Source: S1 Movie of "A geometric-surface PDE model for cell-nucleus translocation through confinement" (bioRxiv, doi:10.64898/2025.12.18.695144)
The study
The authors build a mathematical model of a cell membrane and nuclear envelope as two coupled deforming surfaces, and compare its simulations with microfluidic experiments in which suspended cells are pushed by pressure towards narrow channels.

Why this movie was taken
It is the example experiment used for comparison with the model. It is label-free brightfield, with no fluorescent marker, and shows one cell described as 15 µm in a PDMS chip, viewed from below. The reference cells are skin fibroblasts from healthy donors; the caption does not state this cell's type. The microchannels are 6 × 6 µm in cross-section and 100 µm long, within a wider flow chamber 10 µm high. The pressure was fixed at 165 mbar, at 37°C. It is a single panel with no printed labels, clock or scale bar. Images were acquired at 500 fps (2 ms apart); the file appears to show each image about twice.

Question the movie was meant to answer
How do the position and shape of a cell, and the length of any part of it inside the channel, change over time under this pressure?

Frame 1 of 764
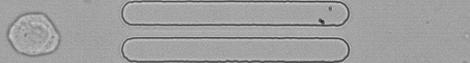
A suspended cell, probably a skin fibroblast, is about to be pushed by pressure into a channel much narrower than itself. In suspension, a cell is a fluid membrane over a contractile actin cortex, enclosing viscous cytoplasm and a nucleus. From other work, the nucleus is usually the stiffest large part, supported by lamins and chromatin, so it often limits passage through tight spaces. Crossing within fractions of a second leaves little time for active crawling. The experiment therefore mainly probes passive mechanics: how cortex, cytoplasm and nucleus deform, and how fast the cell enters under 165 mbar.

For now the cell is still upstream and unconfined at its sides, and the 6 µm channel between the two PDMS walls is empty, with no protrusion at its mouth. Taking the walls as about 100 µm long, the cell spans roughly 23 by 18 µm. That exceeds the stated 15 µm; the 10 µm chamber probably flattens it, though this may not explain the whole difference. Its slightly angular outline is continuous and unblebbed, suggesting an intact cortex. The granular interior shows a faint curved contour that may mark the nucleus, but without a label its boundary is uncertain. To enter, the cell must narrow about threefold and lengthen.

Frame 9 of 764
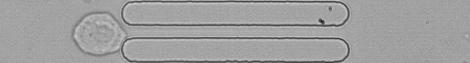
The flow carries the cell to the constriction, speeding up as it nears the mouth, and its leading edge begins to deform there. The cell travels about 29 µm. If each image is indeed shown twice, it moves at 3.0–3.4 mm/s for the first 6 ms and nearly 5 mm/s over the last 2 ms, far too fast for crawling. The final surge is probably fluid converging into the narrow opening and pulling the cell along. On the way it keeps its outline, and a dark granule holds its place inside, so cortex and cytoplasm are carried together with little visible rotation or shear.

At the mouth, the front tapers to a blunt tip reaching only about 2 µm between the rounded wall ends, while the body stays about 19 µm wide. The front was already somewhat angular, so only part of this taper is new. The pressure is probably bending the cortex and pushing peripheral cytoplasm forward first. The rounded contour that may be the nucleus remains behind the entrance, so nuclear resistance has probably not yet come into play.

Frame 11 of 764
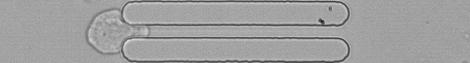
The cell is now being squeezed into the channel front first: its front flows in as a tongue while the wider body stays pressed against the entrance. In about 2 ms, if images are doubled, the tip advances about 10 µm, to about 12 µm past the wall ends, and fills most of the channel's width. The rear moves only about 6 µm, down from more than 9 µm in the step before, so the body is already being braked as it plugs the mouth. The cell lengthens from about 24 to 28 µm. Its body remains about 20 µm wide, so most of the narrowing is local to the mouth.

The pressure drop probably drives soft peripheral cytoplasm through the constriction while the cortex bends and stretches around it. The smooth tip could be cortex-covered cytoplasm or membrane partly detached from cortex, as in a bleb; brightfield cannot separate these. A faint curved boundary already lies 6–7 µm behind the tip, with most of the granular interior behind it in the body. The nuclear boundary cannot be followed reliably, and there is no sign so far of the nucleus blocking entry.

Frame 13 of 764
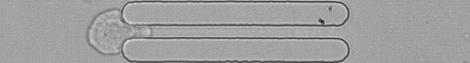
The cell's fast entry has braked sharply, and the body now lodges at the mouth as a plug. After advancing about 10 µm over the preceding interval, the tip gains only about 1 µm in a similar time, reaching roughly 13 µm past the wall ends. The rear moves in by less than half a micrometre, so the cell stays about 28 µm long and the body about 20 µm wide.

The quick tongue probably used the easily deformed peripheral cytoplasm and slack in the cell surface. Going further means stretching the cortex and moving viscous, granular cytoplasm through the mouth. In micropipette aspiration, and in suspended tumour cells drawn into a constriction channel, a fast initial jump followed by slow creep is typical [PMC3287019, PMC4367332].

The curved boundary inside the tongue is now clearer, closing off a cap 6–7 µm long. The cap therefore formed during the jump itself, within a few milliseconds. If it is a bleb, the outside pressure forced it, because spontaneous blebs take seconds to grow [PMC5709380]. A faint rounded contour in the body lies near the entrance, so the nucleus may now be contributing resistance, but its boundary is too uncertain to separate this from cortical or cytoplasmic resistance.

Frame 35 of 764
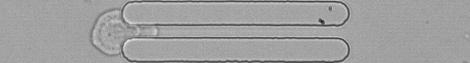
The cell is now creeping: steady pressure keeps drawing it into the channel, but ever more slowly. The tip gains about 3 µm over roughly 22 ms (if images are doubled), more than half of it in the first third, and reaches about 15–16 µm past the wall ends. The rear follows by only about 1.5 µm, so the cell lengthens to about 29 µm while its body stays about 20 µm wide. This decelerating advance fits viscoelastic creep, with cortex and cytoplasm yielding slowly, and the plug is not fully arrested.

The tongue's two compartments are now distinct: a clear cap about 7–8 µm long, and behind it a forward-curving boundary that advances about 2 µm. The cap is probably organelle-poor cytosol. The boundary could be cortex left behind beneath a bleb, the front of the organelle-rich cytoplasm, or the leading edge of the nucleus. If nuclear, the nucleus is already tapering into the mouth and may be setting this pace; without a label, that stays a guess.

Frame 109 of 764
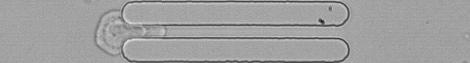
The cell keeps creeping inward while its surface and contents resist the pressure. If images are doubled, the tip gains 3–4 µm over about 74 ms, to about 19 µm past the wall ends, its pace falling from roughly 80 to 35 µm/s. The rear drifts in by only 1.5–2 µm, so the cell stretches to about 31 µm and the body remains almost as wide. No jump marks a yielding cortex or a released nucleus.

The granular interior now enters too. Its forward boundary advances about 3 µm, nearly matching the tip, so the clear cap lengthens by at most about 1 µm. This argues against a bleb growing away from a stationary cortex, although cortex could be flowing forward too. Farther back, the dark granule moves only about 2 µm, close to the rear's advance, suggesting that the contents stretch most near the mouth.

A curved contour in the body now seems to taper into the channel toward that boundary, as a nucleus being drawn into a teardrop would. That remains a guess; dense cytoplasm funnelling inward could look similar.

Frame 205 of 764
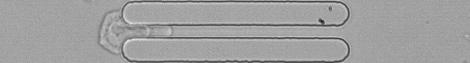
The cell's creep is still slowing, as cortex, cytoplasm and perhaps nucleus yield without either arresting or giving way. If images are doubled, the tip gains about 3 µm over roughly 96 ms, its pace falling from nearly 40 to about 23 µm/s, and reaches about 22 µm past the wall ends. The rear follows by about 1.5 µm, stretching the cell to just over 32 µm.

Extension is now concentrated at the front. The dark granule and the curved contour in the body move with the rear, and the granular boundary gains only slightly more, about 1.6 µm, while the clear cap lengthens from about 9 to 10 µm. Organelle-poor cytosol is probably being driven ahead of a stiffer granular mass, which may contain the nucleus. This weakens my earlier argument against a bleb: membrane could be separating from a slower cortex.

The rear also becomes more angular, with one sharper corner, unlike a uniformly tense droplet; its cortex is probably uneven.

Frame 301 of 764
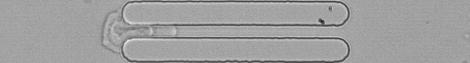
The cell's creep has stopped slowing and become nearly steady, as if a fixed pressure were now working against an almost constant viscous resistance. If images are doubled, the tip gains about 2 µm over roughly 96 ms, at about 23 µm/s from start to end, reaching about 24 µm past the wall ends.

The rear follows by 1–1.5 µm, so the cell lengthens only slightly, to about 33 µm. The granular boundary moves by the same amount as the rear, and the clear cap accounts for the remaining gain of nearly 1 µm. The dense contents therefore shift inward almost as one body, while organelle-poor cytosol still edges ahead.

The rear surface and dark granule draw slightly closer to the curved contour, as if rear cytoplasm were flowing around a stiffer body held at the entrance. That would suit a nucleus wedged in the mouth, but the difference is small and the contour remains unidentified. The persistent rear corner suggests that cortical tension has not rounded the surface.

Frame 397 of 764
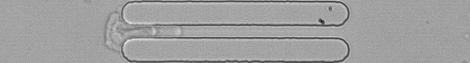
The cell keeps creeping under the fixed pressure, and its slowdown is no longer measurable. If images are doubled, the tip gains about 2 µm over roughly 96 ms (20–25 µm/s), much as in the last interval, and reaches about 26 µm past the wall ends. The pressure now seems mainly to be working against slow viscous flow and sliding of the surface, with no sign of arrest or sudden yielding.

The rear follows by about 1 µm, so the cell lengthens to about 34 µm. The granular boundary gains nearly 1.5 µm and the clear cap reaches about 11 µm, so organelle-poor cytosol probably still runs slightly ahead of the denser contents.

In the body, the rear surface, dark granule and curved contour move in together by about 1 µm. This weakens my suggestion that rear cytoplasm was flowing around a nucleus held in the mouth. Fine texture within the contour rearranges and a smoother rounded patch becomes clearer beside it, so which outline is nuclear remains unresolved.

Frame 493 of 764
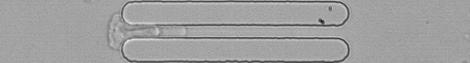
The cell keeps feeding into the channel at a steady creep, and the part left upstream now narrows from the sides as well as from behind. If images are doubled, the tip gains about 2 µm over roughly 96 ms, as in the last two intervals but perhaps just starting to quicken, and reaches about 28 µm past the wall ends. The rear follows by only about 1.2 µm, so the cell goes on lengthening, to about 35 µm. The body's width falls by about 2 µm, most of it late in the interval, to about 16–17 µm, down from about 20 µm early on. Cortex and cytoplasm are probably being drawn from the flanks into the mouth.

The granular boundary advances about 1.5 µm, so the clear cap lengthens only slightly. The dark granule moves with the rear, while the curved contour beside it loses definition, perhaps because the contents are turning or changing depth. That contour is now a weaker guide to the nucleus, and nothing suggests a sudden nuclear release.

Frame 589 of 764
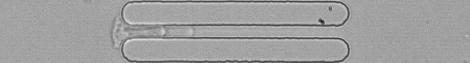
The cell now feeds in faster: its resistance to entry is falling as the wide part outside the channel runs down. If images are doubled, the tip gains about 3 µm over roughly 96 ms, its pace rising smoothly from about 25 to 40 µm/s, and reaches almost 32 µm past the wall ends. The rear follows by about 1.6 µm, so the cell lengthens to about 36 µm. The body outside is now a shallow cap, about 14 µm wide and protruding only 4–5 µm behind the wall ends. With less cortex and cytoplasm left to narrow, a quickening is expected: in other constriction channels, creep likewise ends at a critical length and the cell then enters rapidly [PMC4367332].

The granular boundary gains about 2.5 µm and the clear cap nearly 1 µm, so the dense contents take part in the speed-up. So little body remains outside that much of the nucleus is probably already in the mouth or channel, though its outline is unresolved and a gradual nuclear slip could also contribute.

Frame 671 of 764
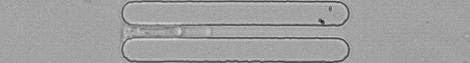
The cell is now breaking through the entrance: its last wide part is squeezed into the mouth, and entry accelerates smoothly. If images are doubled, the tip gains about 8 µm over roughly 82 ms, rising from about 40 to about 170 µm/s, and reaches about 39 µm past the wall ends. At constant pressure, this speed-up fits falling resistance: each step leaves less cortex and cytoplasm to narrow. The rear gains 4–5 µm, and the upstream cap collapses into a short flare between the rounded wall ends. The cell lengthens to about 39 µm, as expected when wide volume is recast as a narrow column.

The granular boundary advances about 7.5 µm, almost with the tip, so the clear cap stays near 13 µm. Cytosol is no longer clearly running ahead of the dense contents. The nucleus is probably now mostly inside this elongated granular column, but its outline remains unresolved. Gradual nuclear slip could contribute, though no abrupt release is visible.

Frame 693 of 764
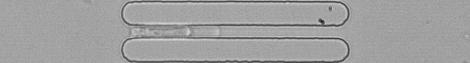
The cell completes its entry and changes from deforming to sliding: the rear leaves the rounded mouth and now lies about 4 µm inside the wall ends. Since the whole cell is enclosed, its nucleus must be inside too, although its outline still cannot be resolved.

If images are doubled, tip, granular boundary and rear each advance about 3.5–4 µm over roughly 22 ms, and the cell stays about 39 µm long. The pace is about 170 µm/s, perhaps still rising slightly, but without the earlier steep acceleration. With no wide part left to narrow, resistance probably now comes mainly from cell–wall friction or drag in a thin fluid film. That would explain why the cell moves far more slowly than during its free approach.

The clear cap stays near 13 µm and its forward-curving boundary keeps its shape. Cytosol and dense contents therefore travel together without remixing visibly, leaving open whether the boundary is cortex behind a bleb, packed organelles or nuclear front.

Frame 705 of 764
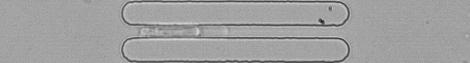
The fully enclosed cell now slides along the channel as one plug and starts a second acceleration. If images are doubled, the pace had levelled off near 170–180 µm/s; now tip, granular boundary and rear each advance about 4 µm over roughly 12 ms, averaging 300–350 µm/s and passing 400 µm/s by the end. The renewed rise begins as the rear clears the rounded mouth, and the rear is now 7–8 µm inside the wall ends.

With length still about 39 µm, further narrowing can hardly explain this gain. Friction is probably falling instead, as the rear leaves the mouth and a lubricating film forms or surface contacts with PDMS break.

The wall edge looks fainter beside the granular column than beside the cap, and this transition travels with the cell. The column is probably denser and pressed close to the walls, so much of the drag may arise there. The tip gains slightly less than the boundary, so the cap begins to shorten, by a few tenths of a micrometre. The nuclear outline remains unresolved.

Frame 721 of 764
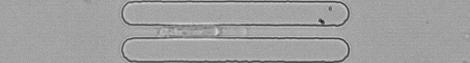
The enclosed cell keeps sliding as one plug and is still accelerating, so its drag is falling even though its shape barely changes. If images are doubled, tip and granular boundary each advance about 8.5 µm over roughly 16 ms, from about 450 µm/s in the first half to 600 in the second. The rear follows by about 8 µm, now 15–16 µm inside the wall ends. Length stays near 39–40 µm. The clear cap has shortened by about half a micrometre since the cell became enclosed, a small but steady change. The front may bulge less as the pressure needed to drive the cell falls, though that is a guess.

With the rear well clear of the mouth, the entrance can no longer explain the gain. A lubricating film that thickens with speed, or surface contacts breaking from PDMS, remain likely causes.

The boundary keeps its rounded front, with no lasting sign of the column's centre being pushed ahead of its edges. Whether it is nuclear remains unresolved.

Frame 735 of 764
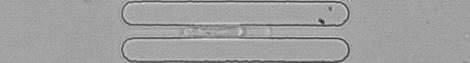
The enclosed cell still slides as one plug and is still speeding up, although nothing in its visible shape explains why. If images are doubled, tip, granular boundary and rear each advance 10.5–11 µm over roughly 14 ms, rising from about 700 to nearly 900 µm/s. The tip is now about 65 µm and the rear about 27 µm inside the wall ends. At this scale viscosity overwhelms inertia, so a faster cell under fixed pressure must be meeting less resistance, not gathering momentum.

The channel keeps the same width along its length, to within 0.1–0.2 µm, so the cell is not simply reaching a visibly wider stretch; its height cannot be seen. Besides film growth or broken contacts, cortex and dense contents may be relaxing in their elongated shape and pressing less on the PDMS. No gap can be resolved to test this.

The length stays at 38–39 µm and the clear cap near 12–13 µm. Granules inside the column keep their places relative to the boundary, and the boundary keeps its shape, so the contents ride as a solid-like plug without visible circulation. The nucleus remains unresolved.

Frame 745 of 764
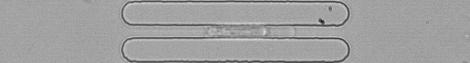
The enclosed cell still slides as one plug and is still shedding drag, now moving about a third as fast as in its free approach. If images are doubled, tip, granular boundary and rear each advance 10.5–11 µm over roughly 10 ms, rising from about 1 to about 1.3 mm/s. The tip is about 76 µm and the rear about 37 µm inside the wall ends.

The wall edge stays faint beside the granular column and sharpens just ahead of its boundary, so the dense contents probably still fill the channel closely. A film too thin to resolve, or fewer adhesive contacts, therefore suits the speed-up better than visible shrinkage away from the PDMS.

The cell stays about 39 µm long and the clear cap near 13 µm, showing no elastic recoil or stretching at this speed. Confined by the walls, cortex and contents cannot regain their width before the exit, about 24 µm ahead of the tip. The nucleus remains unresolved.

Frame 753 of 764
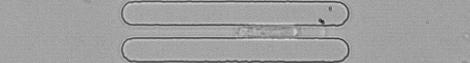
The enclosed cell still slides as one plug and keeps losing drag, now reaching roughly two-thirds of its early free-approach speed. If images are doubled, tip, granular boundary and rear each advance 13–14 µm over roughly 8 ms, rising from about 1.4 to 2.1 mm/s. The tip is about 90 µm and the rear about 51 µm inside the wall ends.

The tip has not yet reached the rounded, widening exit, so release of the front cannot explain this gain. The likely cause remains lower friction at the cell–wall surface, through a thickening fluid film or fewer contacts with PDMS. Behind the rear, the wall edge regains its contrast and no membrane tether or fragment is visible, so any contacts probably release cleanly, within this resolution.

Length stays near 39 µm and the clear cap near 13 µm, so cortex and contents hold their imposed shape. The nucleus remains unresolved.

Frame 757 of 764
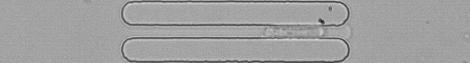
The cell's front now emerges from the channel, carried by a plug that has nearly regained its free-approach speed. If images are doubled, granular boundary and rear each advance 11–12 µm over roughly 4 ms, about 3 mm/s. Much of this gain comes before the tip clears the straight channel, so release of the front cannot be the main cause. Falling wall drag still fits better, probably through a lubricating film or lost contacts with the PDMS.

The tip reaches about 101 µm, just past the wall ends, and its edge becomes a clearer dome that widens slightly where the exit flares. This is the first visible rounding on exit. Cortical tension and pressure in the fluid cytosol probably both contribute, and a bleb-like cap remains possible.

The clear cap stays about 12 µm long and the whole cell about 39 µm. The granular column, presumably carrying the unresolved nucleus, is still confined and has yet to show any recovery.

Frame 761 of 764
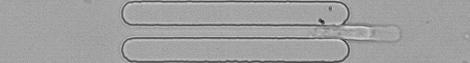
The cell is leaving the channel but does not spring back: about 23 µm of it now lies beyond the exit, still moulded into a rod. If images are doubled, it advances about 8 µm and then about 14 µm in successive 2 ms steps, reaching nearly 7 mm/s and exceeding its free-approach speed. Falling wall drag began this acceleration; now each step also leaves less cell against the PDMS, so exit adds to it. About 15 µm remains inside.

The freed part widens only to about 7 µm, and the dome I described last time becomes a blunt, almost squared tip, so that rounding was not the start of lasting recovery. Cortical tension and elasticity are probably opposed by viscous cytoplasm over these few milliseconds; rearranged cortex or drawing outflow could also preserve the rod.

The front of the granular column has emerged without swelling, and the clear cap stays near 12–13 µm. This suggests slow recovery of dense contents too, but cannot identify the nucleus.

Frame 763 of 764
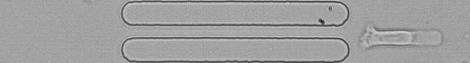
The cell is fully out of the channel, and its recovery is uneven: the rear splays while the rest stays a rod about 7 µm wide. If images are doubled, the tip gains about 18 µm in 2 ms, roughly 9 mm/s, as the last wall contact is lost. The rear gains slightly more, so the cell shortens to about 36 µm.

The rear, now about 5 µm past the exit, becomes a lobed, granular flare 10–12 µm wide. Spontaneous blebs take seconds to grow [PMC5709380], so these lobes are more likely folded membrane and cortex, spread by elastic recoil or by fluid jetting from the unplugged channel. Local damage cannot be excluded. The clear cap (13–14 µm) and the column remain narrow, fitting slow viscous relaxation.

Free of the walls, the column directly behind the cap looks smooth and refractile over about 15 µm, while granules gather in the flare. This smooth part is the best candidate yet for the nucleus, drawn into a rod, and its front would then be the boundary behind the cap. A dense cytoplasmic core could look the same.

Overall, entry took about 0.68 s and transit only about 0.07 s, so deformation at the mouth limited passage.

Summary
The cell behaves as a soft shell of membrane and contractile cortex around viscous contents, driven by pressure rather than by crawling. Times assume that each image is shown twice. It sped up as it neared the mouth, reached it at about 8 ms, and its front then jumped in within a few milliseconds, probably using soft peripheral cytoplasm and surface slack. The wide body lodged outside and the cell crept in for over half a second, slowing to a steady pace of about 22 µm/s between roughly 0.2 and 0.45 s. This is consistent with viscoelastic flow of cortex and dense contents, probably including the nucleus. From about 0.5 s, as the upstream remnant ran down, entry accelerated smoothly to about 180 µm/s. By 0.69 s the whole cell was enclosed. Once its rear cleared the rounded mouth it accelerated again, sliding as one solid-like plug of nearly constant length to about 3 mm/s, which implies falling drag. It emerged at about 0.76 s still rod-shaped, with a flared rear. Entry took about 0.68 s and transit about 0.07 s, so entry limited passage.

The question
The movie answers it clearly for the outline of this one cell. The length inside the channel, to about 1 µm, jumped to 12–13 µm by 12 ms (frames 11–13), then crept to 19 µm at 0.11 s (109), 24 µm at 0.30 s (301) and 28 µm at 0.49 s (493). It reached 32 µm at 0.59 s (589) and about 39 µm at 0.69 s (693), when the whole cell was enclosed. The cell narrowed from about 18 to 6 µm and lengthened from about 23 to 39 µm. The answer is only partial for mechanism: the nucleus is never identified with certainty, height is unseen and timing depends on the image doubling. The starting size exceeds the stated 15 µm. A 39 µm rod in a 6 × 6 µm channel holds at most about 1,400 µm³, which would make the starting outline only 4–5 µm thick, so height, channel depth or cell volume is uncertain.

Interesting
1. The enclosed cell accelerated nearly twentyfold without much visible shape change (frames 693–757), in a channel of even width. Simulated cells in a straight narrow channel elsewhere keep a nearly steady speed (PMC8877651), and so does the enclosed cell in the last 0.1 s of this paper's own simulation (S2 Movie). Wall drag probably fell as a fluid film thickened or PDMS contacts broke. I am confident of the acceleration but not of the cause. Varying wall coating, imaging a dye in the fluid film and tracking pressure and flow would separate these.

2. A clear cap formed at the front within milliseconds, during the first jump, grew from 6–7 to about 13 µm during entry, and then stayed near that length through transit and exit. On release, the 15 µm directly behind it looked smooth and refractile, the best candidate for the nucleus (frame 763). The cap could be a pressure-forced bleb, cytosol separated from packed organelles, or cytoplasm ahead of the nucleus. The compartment is clear but its identity is not. Labelling membrane, F-actin and DNA together would identify it.

3. On release the rear splayed while the rest stayed a rod (frame 763). This suggests slow viscous recovery, with folded surface, fluid jetting or local damage at the rear. I am fairly sure of the uneven recovery, but the movie ends too soon to measure it. Longer recording, propidium iodide or calcium imaging, and actomyosin inhibitors would test these.

